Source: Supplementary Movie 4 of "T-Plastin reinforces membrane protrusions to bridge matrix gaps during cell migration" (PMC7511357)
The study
The authors use cultured human umbilical vein endothelial cells (HUVEC, hTERT-immortalized) to ask which actin-bundling proteins matter when cells push out their membrane, on continuous matrix and on matrix patterns with gaps, and what T-Plastin does there.

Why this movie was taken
It follows T-Plastin in live cells alongside an F-actin reporter. The cells express T-Plastin-mRuby3 and F-tractin-mCitrine, and were plated sparsely on collagen; no drug treatment is stated. Three panels show the same field. Left: T-Plastin-mRuby3 (grey). Middle: F-tractin-mCitrine, which labels F-actin (grey). Right: T-Plastin divided by F-tractin, in a colormap where yellow is high T-Plastin relative to F-tractin and blue is low; the background is masked black. One frame every 5 s; the printed clock (min:s) runs from 00:00 to 24:55. Scale bar 10 µm.

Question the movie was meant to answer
Where in the cell is T-Plastin found relative to F-actin, and does this change, or not, as the cell edge moves over time?

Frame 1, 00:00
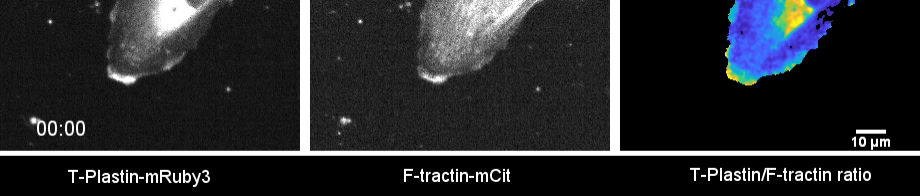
A migrating endothelial cell advances by polymerizing actin against its membrane: Arp2/3 builds branched filaments in thin lamellipodia, and the network flows rearward, disassembles and merges with contractile bundles anchored through adhesions to collagen. T-Plastin crosslinks neighbouring filaments through paired actin-binding domains, which from other work should stiffen a network so that it pushes rather than buckles. F-tractin reports filaments in general, so the ratio asks where T-Plastin exceeds what actin density alone would predict, and whether that pattern follows the edge as it moves.

Here one end of a single HUVEC is in view, its edge free of neighbours. F-actin fills this end with fine, roughly lengthwise fibres and is concentrated at a short cap on the tip. T-Plastin is also concentrated there, and more steeply: the ratio is high in a narrow rim at the tip and in a second patch along the flank, but low over the fibre-rich lamella behind. The cell therefore already holds T-Plastin preferentially at certain stretches of its edge, probably young protrusive actin, though one frame cannot show whether they are advancing. The high ratio deeper in the cell body probably reflects unbound T-Plastin in thick cytoplasm rather than enrichment on filaments.

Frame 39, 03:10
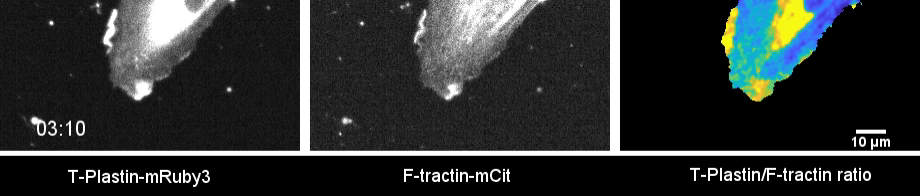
The tip is protruding: its point gains about 5 µm in three minutes, and T-Plastin travels with the advancing actin, which fits the earlier guess that the rim is young protrusive network. The T-Plastin-rich cap is remade several times on the way. It spreads around the tip and its corners by 00:30, draws in by 01:00, builds again until about 02:05, and by 03:10 has shrunk to a compact knob as the tip narrows. Where the cap is lost, T-Plastin drops with F-actin to lamella-like levels, so T-Plastin probably exchanges quickly and marks current assembly rather than leaving a persistent scaffold.

Along one flank, edge patches come and go, and by 03:10 a strong ribbon of both proteins lies there with a high ratio, probably a ruffle or new lamellipodium. The knob's ratio, by contrast, falls from its earlier maximum although both proteins remain dense, so enrichment is not simply fixed by actin density; the knob may be folded or ageing network.

The lamella's ratio rises broadly, mostly in the first minute, because T-Plastin signal climbs while F-tractin stays steady. Stationary debris outside the cell brightens to a similar degree in the T-Plastin channel alone, so this rise is mostly an imaging effect, and the contrast between edge and lamella is safer to read than absolute values.

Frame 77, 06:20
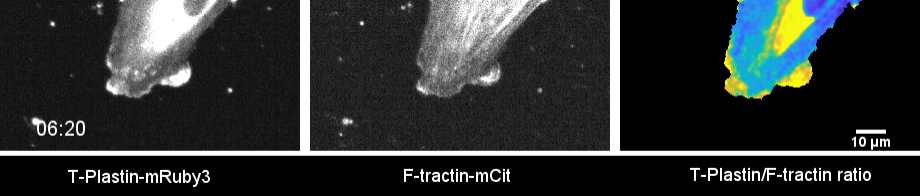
The cell stops advancing along its axis and moves its protrusive activity to the two corners of the tip. The knob and the flank ribbon are gone by 03:40. A lobe then grows from the opposite flank from about 04:15, and a second builds at the other corner by 04:45, while the tip between them gains no ground. T-Plastin relocates within tens of seconds, supporting rapid exchange onto newly assembling actin.

The lobes are out of step. At 05:50 the corner lobe swells while the flank lobe flattens into a dense ribbon, probably a fold or partial retraction; by 06:20 the flank lobe has bulged out again and the corner lobe's ratio has fallen. At 05:50 the corner lobe is rich in T-Plastin but only modest in F-tractin, so enrichment does not require the densest F-actin. Unbound T-Plastin in a thick lobe could contribute.

The lamella's ratio stays nearly level through these minutes, so the swings belong to the lobes rather than to a field-wide drift in either signal.

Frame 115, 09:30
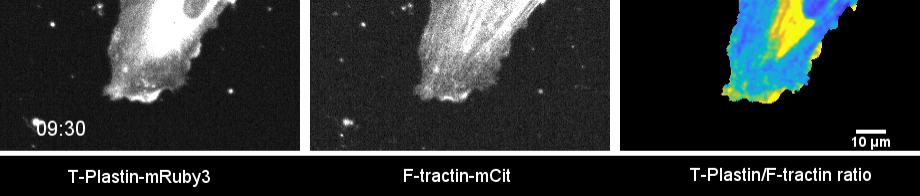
The cell converts one protrusion into lamella and shifts its activity along the tip. Both lobes are strongly T-Plastin-rich at 06:50. The flank lobe then compacts into a small, F-actin-dense knob with an intermediate ratio by 07:55, and by 08:25 only a faint trace of it is left. The cell keeps roughly three quarters of that ground: the notch above the lobe has filled in with lamella whose ratio is low, so T-Plastin left while the cell area stayed. Probably the protrusive network was disassembled or remodelled, and adhesions, unlabelled here, held the margin.

Meanwhile the corner lobe swells to a smooth, round bulge at 08:25 and collapses by 09:00, its T-Plastin and ratio falling. Its roundness could suggest a bleb, but F-actin is also dense there, so a folded ruffle fits too. T-Plastin then builds in a ribbon midway along the tip, which bulges slightly by 09:30, while a small patch appears on the flank. Enrichment again follows transient edge activity, with only about 1–2 µm of net tip advance.

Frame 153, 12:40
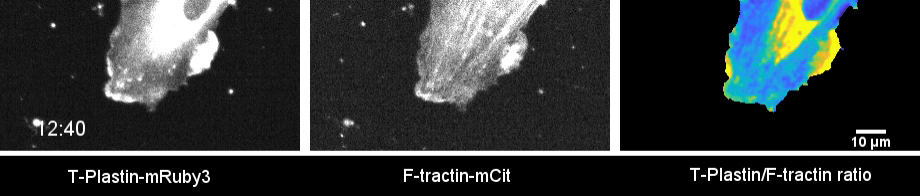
The cell keeps switching protrusions on and off independently around its end, and T-Plastin follows each one. The ribbon on the tip swells by 10:35, pushes into a wedge by 11:05 and rounds into a dense knob at 11:35. By 12:10 it has collapsed to a small spike with a low ratio, so most T-Plastin left within 35 s while some F-actin and membrane stayed, again pointing to rapid exchange. In other cells the related L-plastin recovers by 89% within 20 s of bleaching (PMC2821400).

By then the neighbouring corner has a broad, T-Plastin-rich lobe with only modest F-tractin. By 12:25 it has flattened into a thin, actin-dense ribbon whose ratio is still high, and by 12:40 the ratio has dropped while F-actin remains dense. This repeats the earlier pattern, but T-Plastin falls some 15 s after the actin compacts, so compaction itself probably does not expel it; lobe thickness could contribute.

On the flank, a small patch lengthens into an actin-dense ribbon with an intermediate ratio, then swells about 6 µm outward between 12:10 and 12:40, and its ratio rises along the new margin. It was active alongside the tip, so these sites need not simply compete for T-Plastin.

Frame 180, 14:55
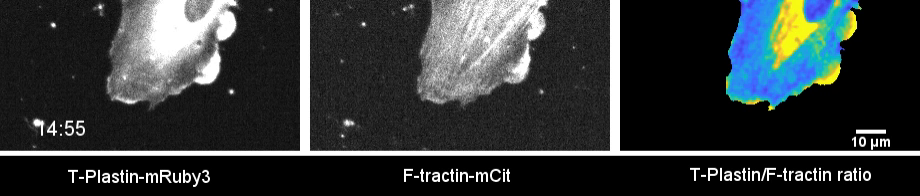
The cell now concentrates its protrusive activity along one flank and widens there, while the tip stays put. By 13:00 the flank lobe has flattened and spread lengthwise into a ribbon rich in T-Plastin and F-actin, with a high ratio along much of it; by 13:25 the ribbon has swollen into rounded lobes. It flattens and thickens again, then by 14:55 resolves into two separate bulges, with little T-Plastin on the edge between them. Assembly was probably sustained at two sites and shut down in between.

The margin below the original lobe moves outward by several micrometres. Much of the ground that lobe occupied is now T-Plastin-poor lamella, so T-Plastin stays with the new margin instead of remaining on older network. At 14:30 the upper ribbon is actin-dense but only intermediate in ratio; at 14:55 the rounded lobes are high again. That repeats the expansion–compaction pattern, although lobe thickness still cannot be excluded.

The opposite corner loses its enrichment by 13:00 and regains only a small patch. The tip spike persists, mostly at low ratio, so a projecting edge alone does not recruit T-Plastin.

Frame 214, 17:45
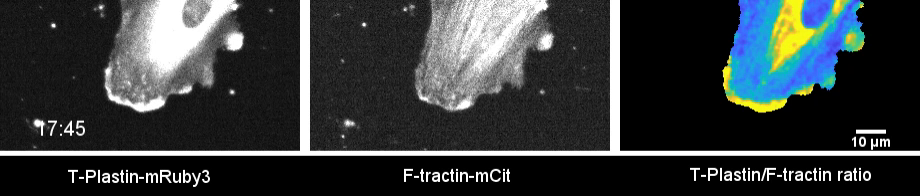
The cell shifts its protrusive activity from the flank back to the tip. The lower flank lobe compacts by 15:25 into a knob dense in F-actin and T-Plastin, with an intermediate ratio, then shrinks until by 17:45 only a T-Plastin-poor, low-ratio projection remains between notches. This loss takes over two minutes, so departure is not always as quick as at the tip earlier; T-Plastin probably lingers while dense actin persists. The upper lobe keeps cycling instead: compact at 15:25, it swells again by 15:50 with a high ratio along its outer rim, then compacts over the next two minutes to a round knob of intermediate ratio.

At the tip, T-Plastin lines one corner by 15:50, fluctuates, then builds a small lobe by 16:50. This broadens into a crescent at 17:15 and a nearly continuous rim around the corner by 17:45, advancing the margin about 2–3 µm and absorbing the old spike. The ratio is highest here although F-actin is denser in the flank knob, again linking enrichment to expansion.

T-Plastin spots also appear behind the tip, some matching F-actin: perhaps dorsal ruffles or endocytic structures.

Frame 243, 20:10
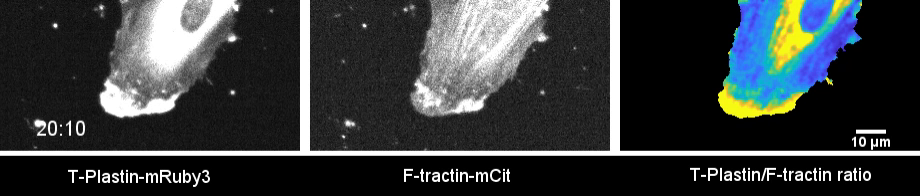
The cell now concentrates its protrusion at the tip and withdraws the flank. The flank margin pulls in by up to about 7 µm, losing roughly 60 µm² and gaining almost nothing, and leaves thin spikes, probably retraction fibres. Its actin-dense knob shrinks to a bright point of low ratio, so F-actin outlasts T-Plastin enrichment where the edge retracts. Losing these sites may free actin subunits and T-Plastin for the tip, though the two regions were active together earlier.

The tip assembles in pulses. By 18:10 the rim has thickened rearward into a wedge with dense F-actin arcs and a partly intermediate ratio, while the corner loses T-Plastin; this looks like a ruffle folding back. T-Plastin returns at the corner by 19:00, joins the tip in a continuous, high-ratio band at 19:20, splits around a T-Plastin-poor notch at 19:45 and rejoins by 20:10 as a broad cap. These cycles carry much of the tip forward 2–4 µm, a large step for this cell, though the repeated splitting suggests that some assembly goes into ruffling.

The cap's ratio is high both over its patchy, modest F-actin and over a denser stretch beside it, so enrichment follows the newly expanded network rather than actin density; its thickness could contribute.

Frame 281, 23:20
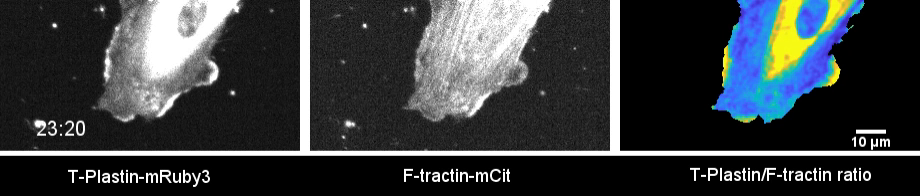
The cell dismantles its tip cap and restarts protrusion elsewhere, including on both flanks. By 20:40 the cap splits into two dense patches, and at 21:15 T-Plastin and F-actin form a ribbon along the tip. This breaks into a corner knob and a lobe at 21:45. The lobe shrinks, and by 22:50 the tip has lost nearly all its enrichment. The cell nevertheless keeps about 95% of the cap's ground as low-ratio lamella, so T-Plastin is not needed at high level to hold the margin; adhesions probably do that. The upper part of one flank, also T-Plastin-poor, meanwhile withdraws by up to about 6 µm, its bright point drawn inward and trailing a retraction fibre. A margin without enrichment can therefore hold or retract, so something else probably decides which.

By 23:20 T-Plastin lines a strip on the opposite flank, and a small point lower on the withdrawing flank has rounded within 30 s into a bulge several micrometres wide. Both have high ratios over modest F-actin. In the bulge T-Plastin is strongest at the rim, which fits recruitment to new edge network better than lobe thickness alone. A ribbon beside the tip is rich in both proteins but lower in ratio, so dense actin alone does not set enrichment.

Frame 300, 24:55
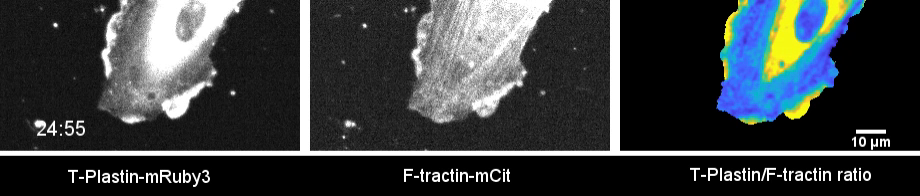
The cell revives the ribbon beside its tip as a large protrusion. Until 24:10 the ribbon shifts and compacts, dense in T-Plastin and F-actin with a mostly intermediate ratio. It swells by 24:25, extends along the margin by 24:40, and by 24:55 is a rounded lobe several micrometres across, with a high ratio especially outward. A compacted site can therefore resume expansion and regain enrichment, probably through new assembly, though lobe thickness may add to the signal.

The neighbouring flank bulge shrinks and loses its enrichment as the margin between it and the lobe fills in. On the opposite flank, T-Plastin breaks into patches, some forming small bulges, and rejoins as a long ribbon as the margin advances up to about 3 µm and loses almost no ground; a short rim also returns at the tip.

A small round region behind the tip stays poor in T-Plastin throughout, and F-tractin dips there too, so it is probably a compartment that excludes cytoplasm, such as a vacuole or macropinosome.

Across the movie, T-Plastin enrichment at the edge moves with active protrusions, while the fibre-rich lamella stays low. This shows association; it does not test whether T-Plastin drives protrusion.

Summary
This endothelial cell pushes its edge outward by assembling actin in short-lived protrusions, and T-Plastin, a filament crosslinker, concentrates in them while they are active. At 00:00 T-Plastin rims the tip. By 06:20 protrusion has moved to lobes at the tip corner and one flank, by 14:55 to two bulges on a flank, and by 20:10 to a broad cap on the tip. By 24:55 that cap is gone, and T-Plastin marks a new lobe beside the tip and an advancing ribbon on the opposite flank.

When a protrusion stops, T-Plastin leaves within tens of seconds to a few minutes. The ground often remains as T-Plastin-poor lamella with lengthwise actin fibres, but one flank withdraws between 17:45 and 22:50, leaving retraction fibres. Through these partly wasted pulses the tip still gains roughly 10–12 µm in 25 minutes. The nucleus, at the edge of view from the start, moves forward by nearly as much (about 6 µm of it after 14:55), so the cell body follows.

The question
T-Plastin overlaps F-actin but is enriched relative to it mainly at protruding edges. The ratio is low over the fibre-rich lamella. Around the whole margin it is lowest where the edge is still, somewhat higher where it retracts and highest where it advances, and this order holds between stretches of similar F-tractin signal. The pattern changes as the edge moves: enrichment appears with new lobes, travels with them and fades when they compact or stop (06:20, 14:55, 20:10, 24:55; the cap's loss between 20:10 and 22:50 is clearest).

The movie answers this clearly for the edge of this one cell, but only partly overall. T-Plastin signal climbs even on stationary debris in the first minutes, so the early rise in ratio is mostly an imaging effect. The high ratio around the nucleus probably reflects unbound T-Plastin in thick cytoplasm, and lobe thickness may inflate edge values. The movie cannot show whether T-Plastin drives protrusion.

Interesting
The ratio often falls when a lobe compacts, although F-actin stays dense (07:55, 12:40, 15:25), and rises on re-expansion (15:50, 24:25–24:55). T-Plastin may prefer young filaments, with other crosslinkers taking over later; in melanoma-cell filopodia T-Plastin is stronger distally and α-actinin proximally (PMC2910478). Local calcium is an alternative, since calcium inhibits T-Plastin bundling and mutants with altered calcium sensitivity shift between lamellipodia and adhesions (PMC7244493). Moderately sure of the pattern, less of the cause. Test: add a volume marker, photobleach T-Plastin in each phase, and co-image α-actinin and calcium.

The cell keeps about 95% of the cap's ground after T-Plastin leaves (20:10–22:50), while a T-Plastin-poor flank withdraws. Adhesions may decide which margin holds, with T-Plastin helping more in pushing than in holding. It is not strictly required for pushing: in this study a T-Plastin knockout cell on patterned stripes still spreads across gaps. Confident of the retention; the mechanism is a guess. Test: image paxillin, and deplete T-Plastin acutely during and after protrusion.

The nucleus is T-Plastin-poor while the surrounding cytoplasm is rich (20:10, 24:55), as in the study's other two T-Plastin recordings. Active export or simple exclusion could explain this. Confident of the depletion, unsure of the cause. Test: block export with leptomycin B, and compare with free mRuby3 and endogenous staining.

